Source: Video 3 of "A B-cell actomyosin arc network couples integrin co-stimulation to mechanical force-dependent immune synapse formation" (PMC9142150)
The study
The authors use super-resolution imaging of mouse primary B cells to ask whether engaging the integrin LFA-1 with its ligand ICAM-1, together with the B-cell receptor, affects actin at the immune synapse, the contact face between the cell and an activating surface.

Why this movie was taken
To examine where actin structures at the synapse originate. It shows one live spleen B cell expressing GFP-F-Tractin, a reporter for F-actin (greyscale, brighter where there is more F-actin), on glass coated with anti-IgM (stimulates the B-cell receptor) and ICAM-1. No inhibitor is mentioned. Imaging is TIRF-SIM, so only the region next to the glass is seen. Left panel (3A): whole cell, scale bar 5 µm. Right panel (3B): magnified view of the white boxed region at the cell edge, scale bar 1 µm. One image every 3 s for 300 s; clock in min:s; played at 10 fps. Each image appears to be repeated about three times in the file.

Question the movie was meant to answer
How is F-actin arranged across the contact face, and how do structures at the edge relate to those further inside over time?

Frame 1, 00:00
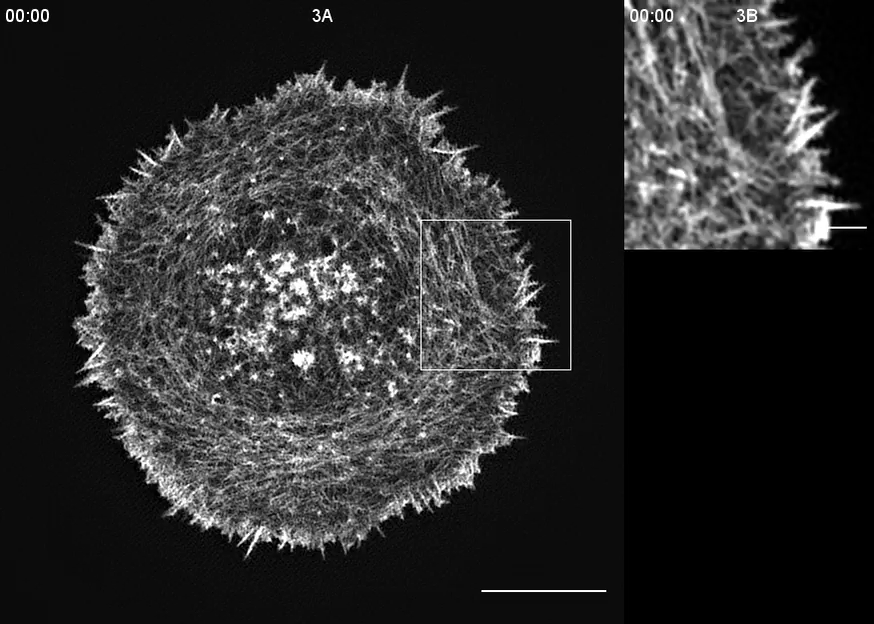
This B cell has already spread fully onto the anti-IgM and ICAM-1 glass and sorted its F-actin into concentric zones, the layout of a mature immune synapse. F-Tractin marks a bright, ragged rim where actin bundles project outward as spikes, probably held together by formin-type linear filaments set in a branched Arp2/3 network. Inside it, long filaments and thin bundles run largely parallel to the edge, forming a broad ring of arcs that is clearest below the centre and along the inner side of the boxed region. The middle holds bright actin clumps over a finer mesh, perhaps Arp2/3-driven foci.

In T cells, branched actin at the rim polymerises against the membrane and flows inward, while formin-made filaments rooted at the edge are swept into arcs that myosin II contracts, helping carry receptor clusters to the centre. Here B-cell receptor signalling probably activates LFA-1, whose grip on ICAM-1 may promote similar arcs.

The box tests that origin: some edge spikes lie nearly perpendicular to the membrane, with oblique bundles behind them, but one still frame cannot show whether these are continuous or moving. If spikes feed arcs, their inner ends should lengthen, bend and join the ring as it moves inward.

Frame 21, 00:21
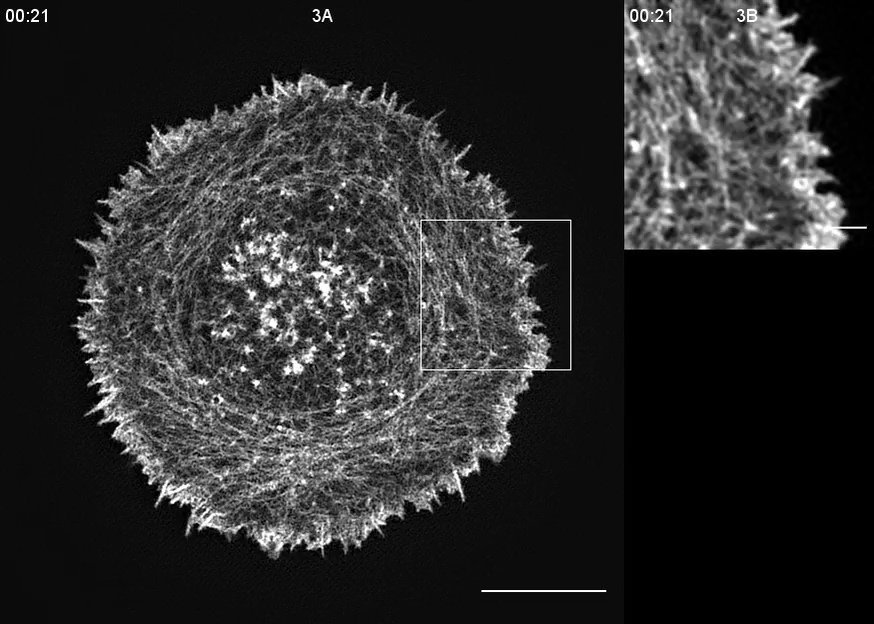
The B cell is rebuilding its rim within seconds while keeping the zoned synapse, so the pattern looks like a steady state of assembly and loss. In the box, the long lower spike disappears into a dense F-actin protrusion by about 9 s, and that protrusion then edges outward, probably as branched Arp2/3 growth overtakes the bundle. The oblique spike above it shows its inner end slightly deeper in the rim at 9–12 s, then loses its identity by 18 s. It could have been dispersed, depolymerised or absorbed into the mesh.

Behind the rim, the sparse pocket fills with fine mesh, while the bundle along its inner border persists and, from about 12 s, can be traced further along the edge where oblique strands had fanned outward. Rim-derived filaments may be aligning into an arc there, but I cannot follow one spike into it. The arcs around the centre now outline it more clearly, perhaps under myosin II tension, while the central clumps rearrange without dispersing.

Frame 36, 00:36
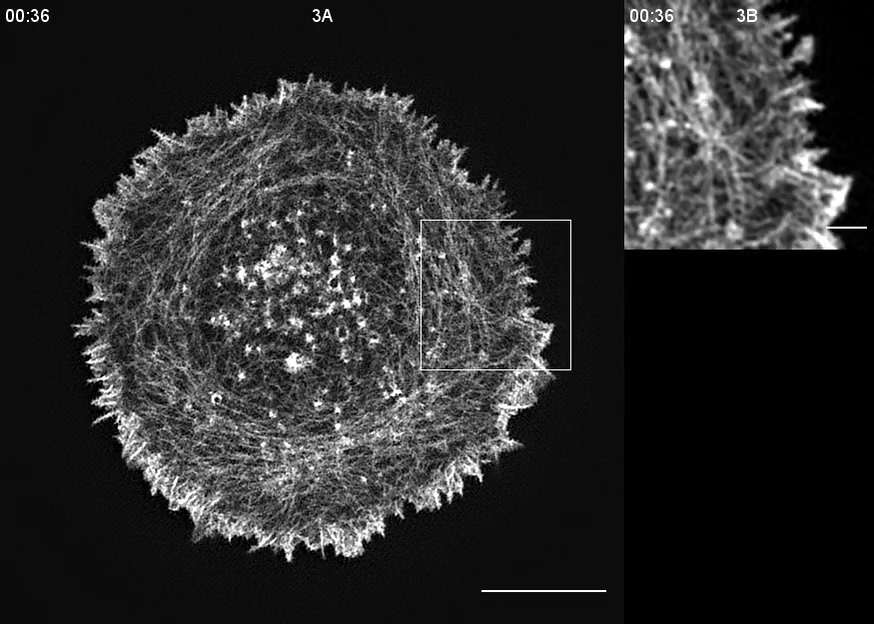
The B cell now brings rim and arcs briefly into contact. In the box, filaments behind the edge gather into a star-shaped node, starting as a brighter crossing on the inner bundle at about 30 s and distinct by 36 s. Strands from the node reach toward the rim on one side and merge with edge-parallel bundles on the other. Myosin II pulling crosslinked filaments together could produce this, though local nucleation or crosslinking alone is also possible. It fits arcs being built from rim-connected filaments, but I cannot follow one spike moving inward here.

The lower protrusion pushes out locally by roughly half a micrometre, keeping dense F-actin at its front and a sparse pocket behind. This fits polymerisation concentrated at the membrane with filament turnover further back.

In the centre, the larger clumps break into smaller, more separate foci while one compacts, so bright F-actin covers less of the contact face than at the start. The arc bordering the centre on the side opposite the broadest arcs becomes sharper.

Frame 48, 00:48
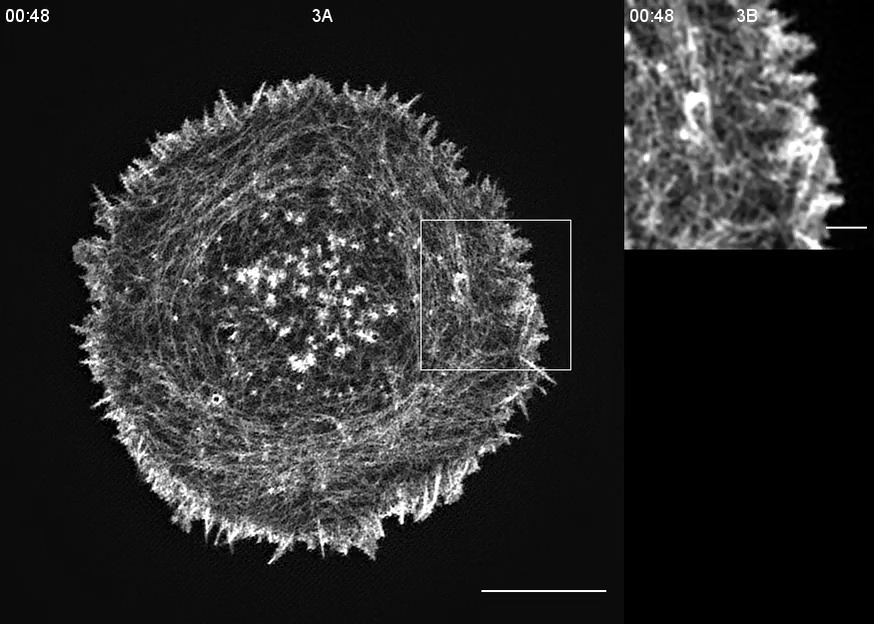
The B cell lays a rim spike down along its own edge, a first visible step from a protruding bundle toward an edge-parallel one. In the box, the lower protrusion stops advancing and its front sharpens into a spike slanted along the edge (39–42 s). The membrane beside it then pushes out into a broad, dense, smoother front, probably because Arp2/3 growth has shifted sideways. The slanted spike stays traceable as a bright bundle and by 48 s lies behind that front, about half a micrometre further in. Retrograde flow carrying a membrane-rooted bundle would tilt and move it this way, though it is still inside the rim and has not joined an arc.

The star-shaped node loses its common crossing by 39 s, so it was only a brief contact. Beside its former position, an F-actin focus brightens on the inner bundle, gains a short edge-parallel strand by 42 s, and by 48 s has become a hairpin-like loop under a micrometre long. A bundle buckling under myosin II contraction could do this, as could actin assembling around a membrane invagination or vesicle; F-Tractin alone cannot distinguish them.

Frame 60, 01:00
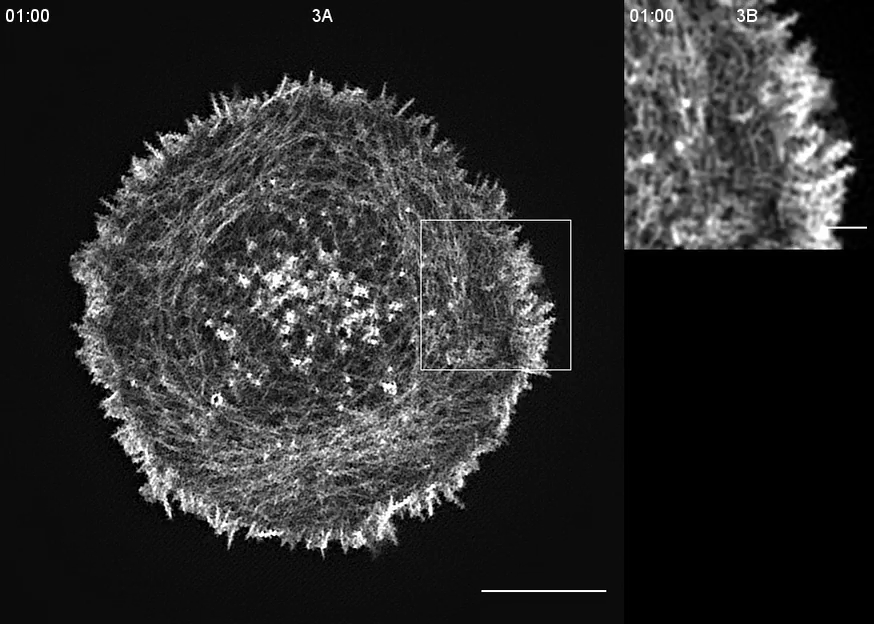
The B cell carries the tilted rim bundle further inward while new rim grows ahead of it. By 51 s a smooth F-actin lobe has pushed beyond the bundle, consistent with branched Arp2/3 growth. By 57 s spikes nearly perpendicular to the membrane fill the lobe, perhaps because formins or bundling proteins organise its filaments.

The bundle is the slanted spike of 42 s. It turns nearly parallel to the edge and by 57 s has reached the base of the rim, about 1 µm further in, a speed near 4 µm per minute, before fading by 60 s. Retrograde flow explains both its motion and its tilt, and the sparse zone behind gains short edge-parallel filaments by 60 s. One spike has therefore been followed to an edge-parallel bundle at the inner border of the rim. Its last step into an arc is not seen, so those filaments could instead have assembled locally.

The hairpin-like loop collapses within 3 s into foci, then small puncta, so it was not a lasting arc component. Central clumps keep rearranging and draw closer together, while a small F-actin ring at the central border persists, suggesting a more stable structure.

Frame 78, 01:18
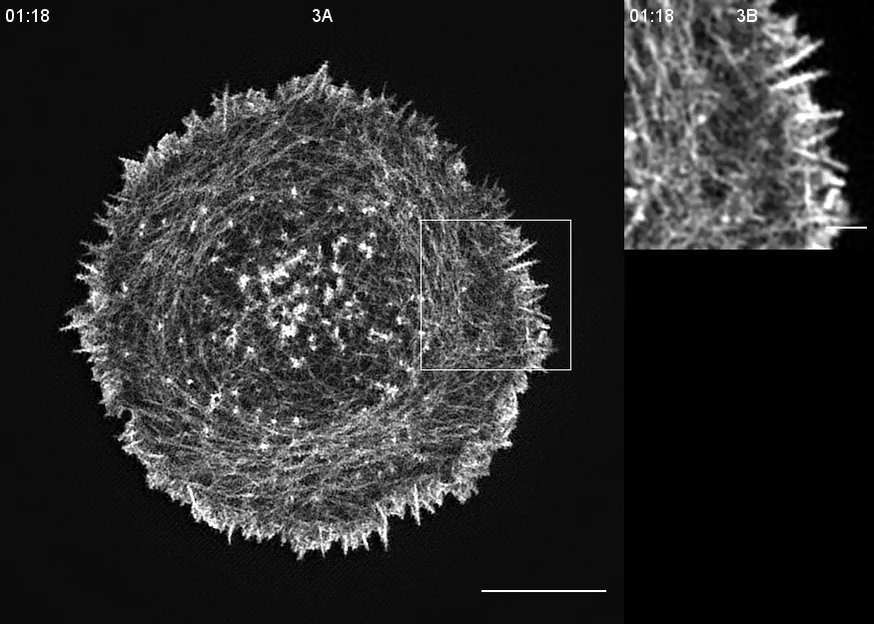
The B cell turns its ribbed lamellipodial front into a row of discrete, filopodium-like spikes. In the box, the dense F-actin lobe first opens into a coarse net of loops and ribs (63–66 s). Straight spikes then stand out from 69 s, and some share forked bases at 69–72 s. By 78 s they are up to about 1 µm long, but their tips lie close to the lobe's former front, while the edge between them has drawn back by up to roughly half a micrometre. Much of the change is therefore loss of branched mesh around surviving bundles, probably filaments converged by formin or VASP activity and crosslinking, rather than simple outgrowth.

At 78 s a short edge-parallel strand touches the lower spike roots, and the inner arcs appear straighter and better aligned. Spikes and arcs nevertheless remain separated by a zone of fine mesh, so continuity is still unproven. Spikes also sharpen on the opposite side of the cell.

The central clumps keep rearranging, while the small border ring keeps its place, its dark hole and a bright wall, so it turns over differently from the foci around it.

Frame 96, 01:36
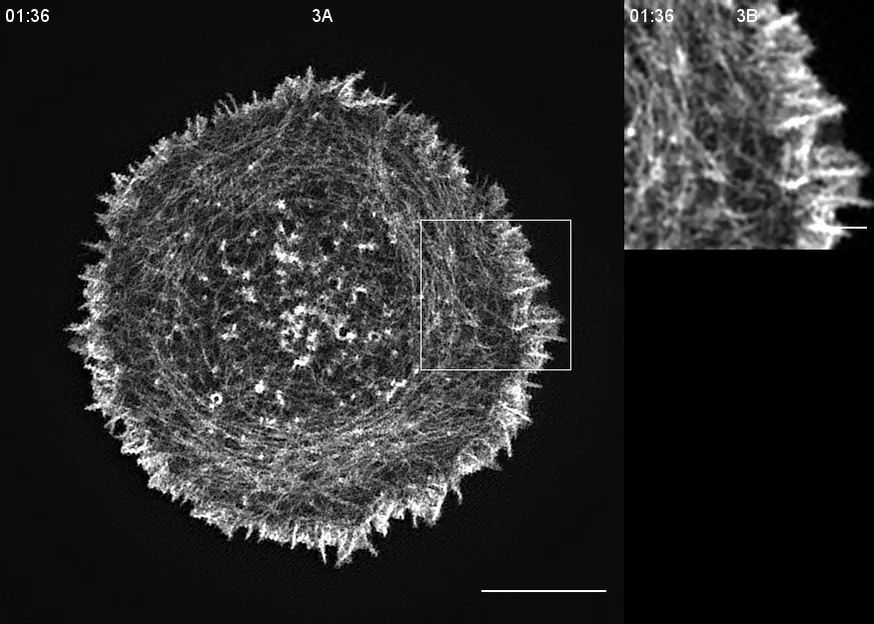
The B cell refills the gaps between its spikes, reversing the earlier mesh loss, so its rim seems to alternate between ribbed and webbed states. In the box, a rounded F-actin lobe swells beside the lower spikes by 81–84 s, probably an Arp2/3-driven burst. It breaks into ribs by 87 s, while mesh later fills between the upper spikes. One upper spike stays nearly in place from 87 to 96 s as mesh advances around it, so not every bundle is swept inward at once.

Behind the rim, oblique strands become clearer from 87 s; by 93 s one runs from near the arcs to a lower spike root. This is a direct sign of continuity, though crossing filaments could look the same.

In the centre, clumps separate into foci and rings about half a micrometre wide, perhaps actin around membrane invaginations or podosome-like adhesions. The border ring stays open and in place while these rearrange, so it is the steadier structure.

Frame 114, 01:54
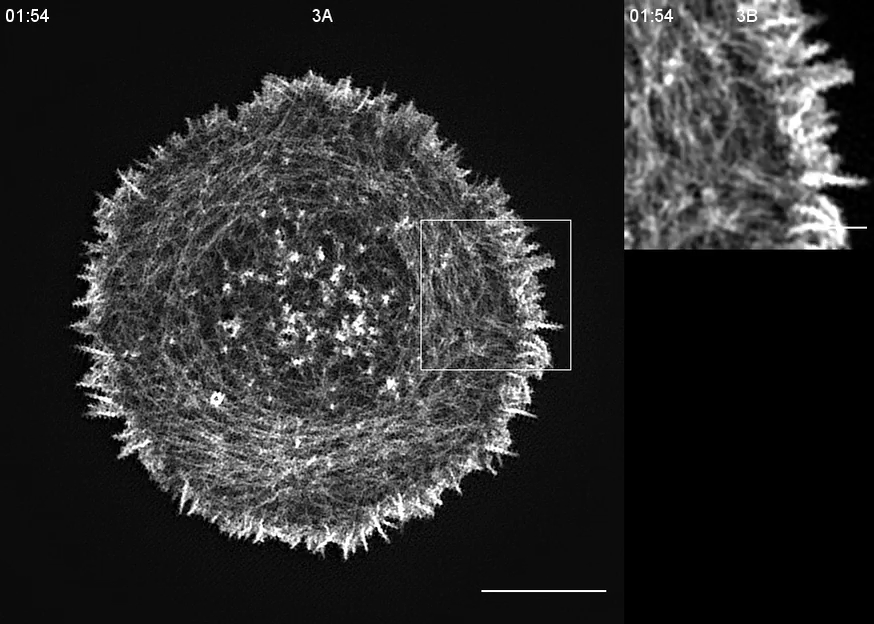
The B cell keeps one spike rooted while the F-actin around it is rebuilt, so bundles at the rim outlast the branched mesh between them. In the box, webbed lobes split into ribs by 102 s, and the upper spike narrows and bends at 105 s before merging into a blunter, retracting edge. The lower spike stands clear from 105 s. Its root does not move inward through 114 s, while its tip draws back by about 0.4 µm. Flow may be resisted there, perhaps by LFA-1 gripping ICAM-1, while tip growth no longer makes up for loss.

At 114 s oblique strands fan from that root toward the arcs. This repeats the arrangement seen at 93 s, strengthening the case for continuity, but the root is not carried inward and overlap remains possible.

The broadest arcs look longer and better aligned by 114 s and keep drifting toward the centre at a few tenths of a micrometre per minute, far slower than rim bundles. Myosin II contraction could drive this steady slide. Central rings and clumps remodel into compact foci with fewer at the periphery, while the border ring's wall thickens and its hole starts to fill.

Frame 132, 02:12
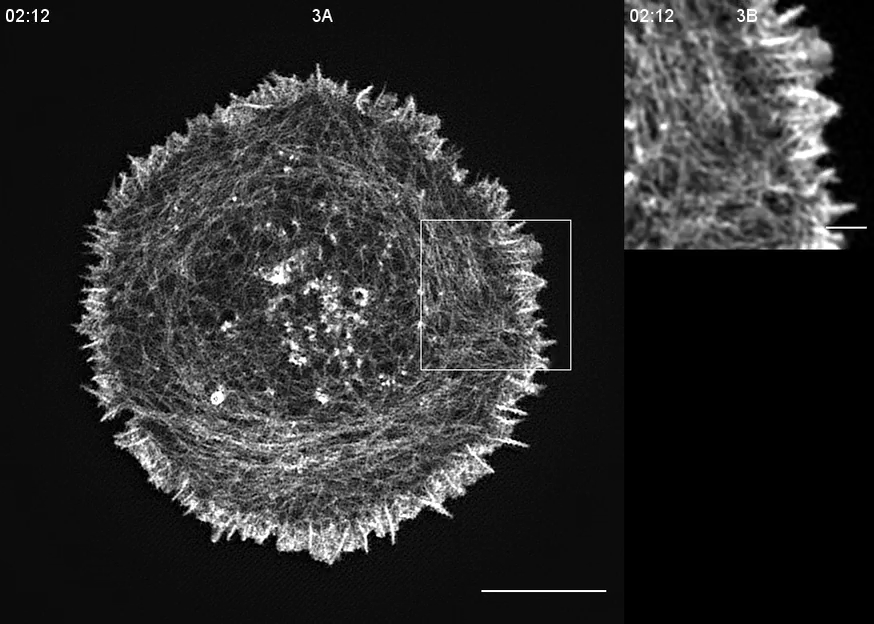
The B cell again bends rim bundles toward the edge direction. In the box, the root of an upper spike hooks along the edge at 117–123 s while its outer part still points outward, as expected if inward flow bends a bundle rooted at the membrane. By 126 s an edge-parallel strand lines the inner border of the rim nearby, but I cannot be sure it is the same bundle. Lower down, the long-lived spike keeps shortening, its tip back by nearly another half micrometre by 126 s, and stays traceable until about 129 s. A curved strand runs inward from its root at 123–126 s. Edge-parallel filaments then lie nearer the rim by 132 s.

The broadest arcs gather into thicker bundles, and one end converges on a notch that opens in the rim by about 126 s and deepens by 132 s. Arc contraction by myosin II could be pulling the edge inward there, though local loss of protrusion could also leave a gap.

In the centre, scattered foci draw into a tighter cluster, with one large aggregate and a new ring of F-actin. The older border ring fills its hole and becomes a bright, nearly solid spot by about 126 s, a burst of local actin assembly.

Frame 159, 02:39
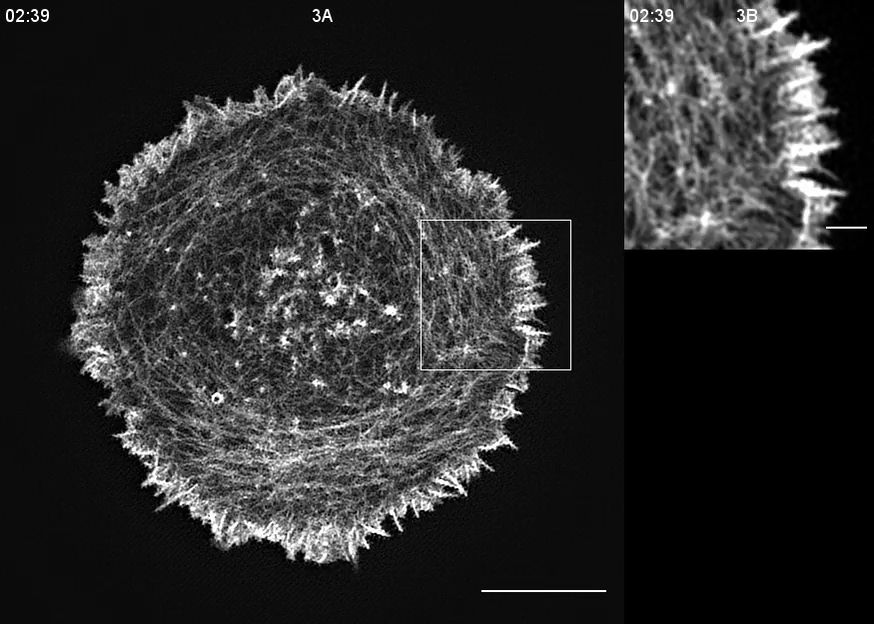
The B cell lays another rim bundle parallel to its edge and carries it inward. In the box, the lower spike sharpens by 141 s, and a neighbouring spike stands along the front at 144 s. By 150 s that neighbour is a bright, straight bundle running from the first spike's base along the edge, making an L-shape that is cleanest at 153 s. The bundle then moves about half a micrometre toward the centre by 159 s, near 3 µm per minute, turning more parallel to the edge as it thins and becomes beaded. The protruding arm stays attached. This matches retrograde flow sweeping a tilted spike toward the arc zone, as between 42 and 57 s, though it has not yet reached an arc.

Behind it, filaments converge on a star-shaped node by about 144 s, and strands fan from it toward the rim at 153 s. It persists to 159 s, outlasting the earlier node, perhaps through myosin II clustering or crosslinking.

The rim notch closes while the broad arcs loosen into finer, more dispersed bundles, so any contractile pull there was brief. In the centre, the large aggregate breaks up and the newer ring disappears; the border ring's wall thins and its hole reopens.

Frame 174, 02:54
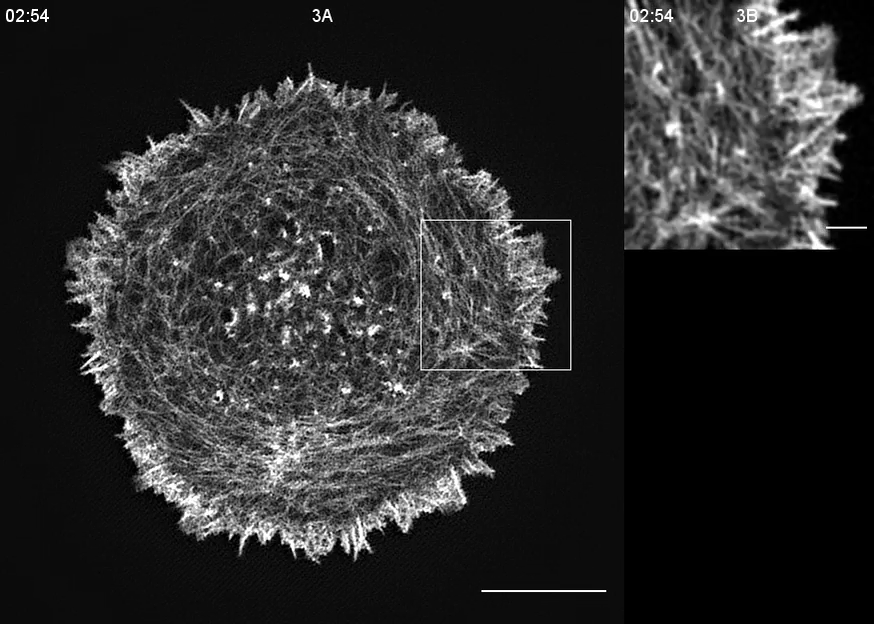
The B cell switches this stretch of rim back to webbed growth while holding a filament node behind it. In the box, F-actin mesh fills between the upper spikes from 162 s, and the front advances by up to roughly half a micrometre, forming a pointed lobe by 174 s, consistent with renewed Arp2/3 growth. An oblique bundle crosses the lobe at 174 s, so linear filaments persist or re-form within it. The edge-parallel arm of the L-shaped join moves slightly further in by 162 s, shortens, and is lost by 165 s at the inner border of the rim. It was carried toward the arcs but is not seen to enter one, so it may have been dismantled there.

The star-shaped node has now lasted about 30 s nearly in place, with strands fanning toward the rim, probably a crosslinked or myosin II-rich junction.

A bright F-actin patch builds across the broadest arcs from about 162 s, reaching some 2 µm across them. It could reflect local nucleation or contractile clustering. Central clumps separate into foci and crescents around dark holes, possibly membrane invaginations. The border ring's wall dims and thins around an open hole.

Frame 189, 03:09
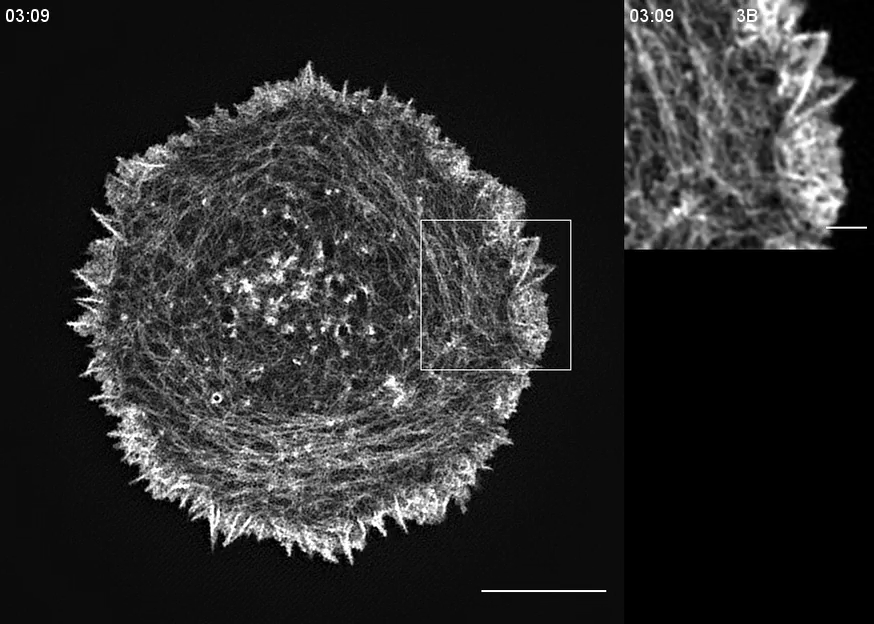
The B cell keeps one rim bundle while rebuilding the mesh around it. In the box, the oblique bundle seen at 174 s thickens and straightens by 183 s, then swings toward the edge direction by 189 s, when it forms a V with a second spike. Its root slides along the rim's inner border rather than entering the arcs, so the tilt could precede arc formation but does not show transfer. Below it, separate spikes are webbed into a dense, rounded lobe by 186–189 s, probably by another Arp2/3 burst.

The star-shaped node weakens from 183 s and ends as a diffuse patch. Nearby arcs become straighter and more parallel by 186 s, while the bright patch on the broadest arcs disperses, leaving aligned bundles. Myosin II tension could explain this ordering, but sparse mesh still separates arcs from rim.

Central clumps gather into a tighter cluster. The border ring, ragged at 174 s, becomes a crisp circle again from 180 s in the same place, perhaps as actin around a membrane invagination or vesicle whose coat is renewed.

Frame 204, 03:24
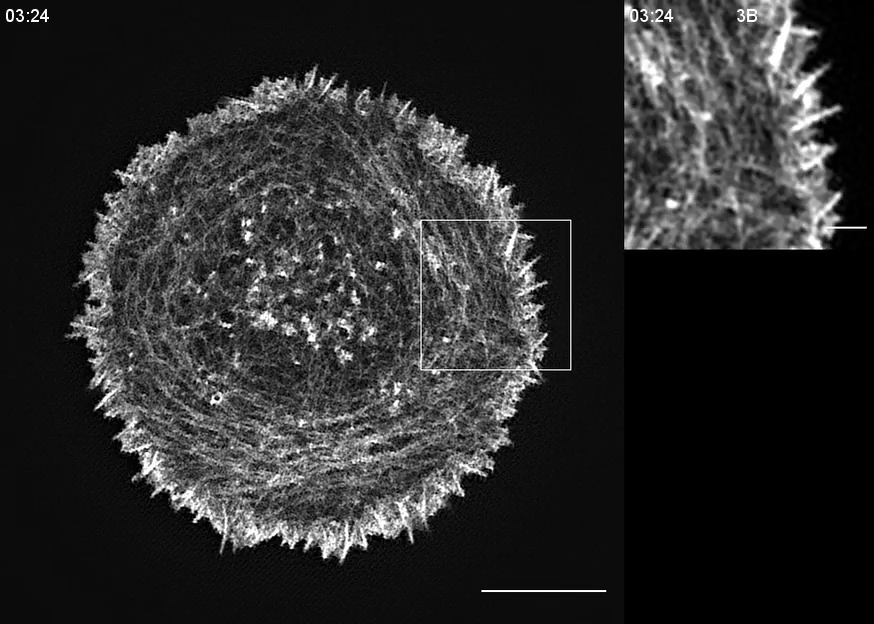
The B cell turns a rim spike into an edge-parallel bundle and sweeps it inward. In the box, the arm of the V that was tilting at 189 s becomes thick and bright by 192–195 s. It then moves about 1 µm toward the centre by 204 s, close to 4 µm per minute, ending almost parallel to the edge at the base of the rim while new spikes stand outside it. Its position can be followed in every image, so retrograde flow carrying and tilting a membrane-rooted bundle is the simplest reading.

The webbed lobe below returns to a spiked edge, repeating the cycle seen near 78 s: ribs show by 192 s, stand apart by 195–198 s and form short spikes by 204 s. The edge between them has drawn back by roughly half a micrometre, so loss of branched mesh probably matters more than outgrowth.

A kinked bundle runs down from the arcs and then obliquely toward the lower rim until about 201 s, as if rim-connected filaments join the arcs there too, though crossing is possible. The tight central cluster loosens into scattered foci, while the border ring persists.

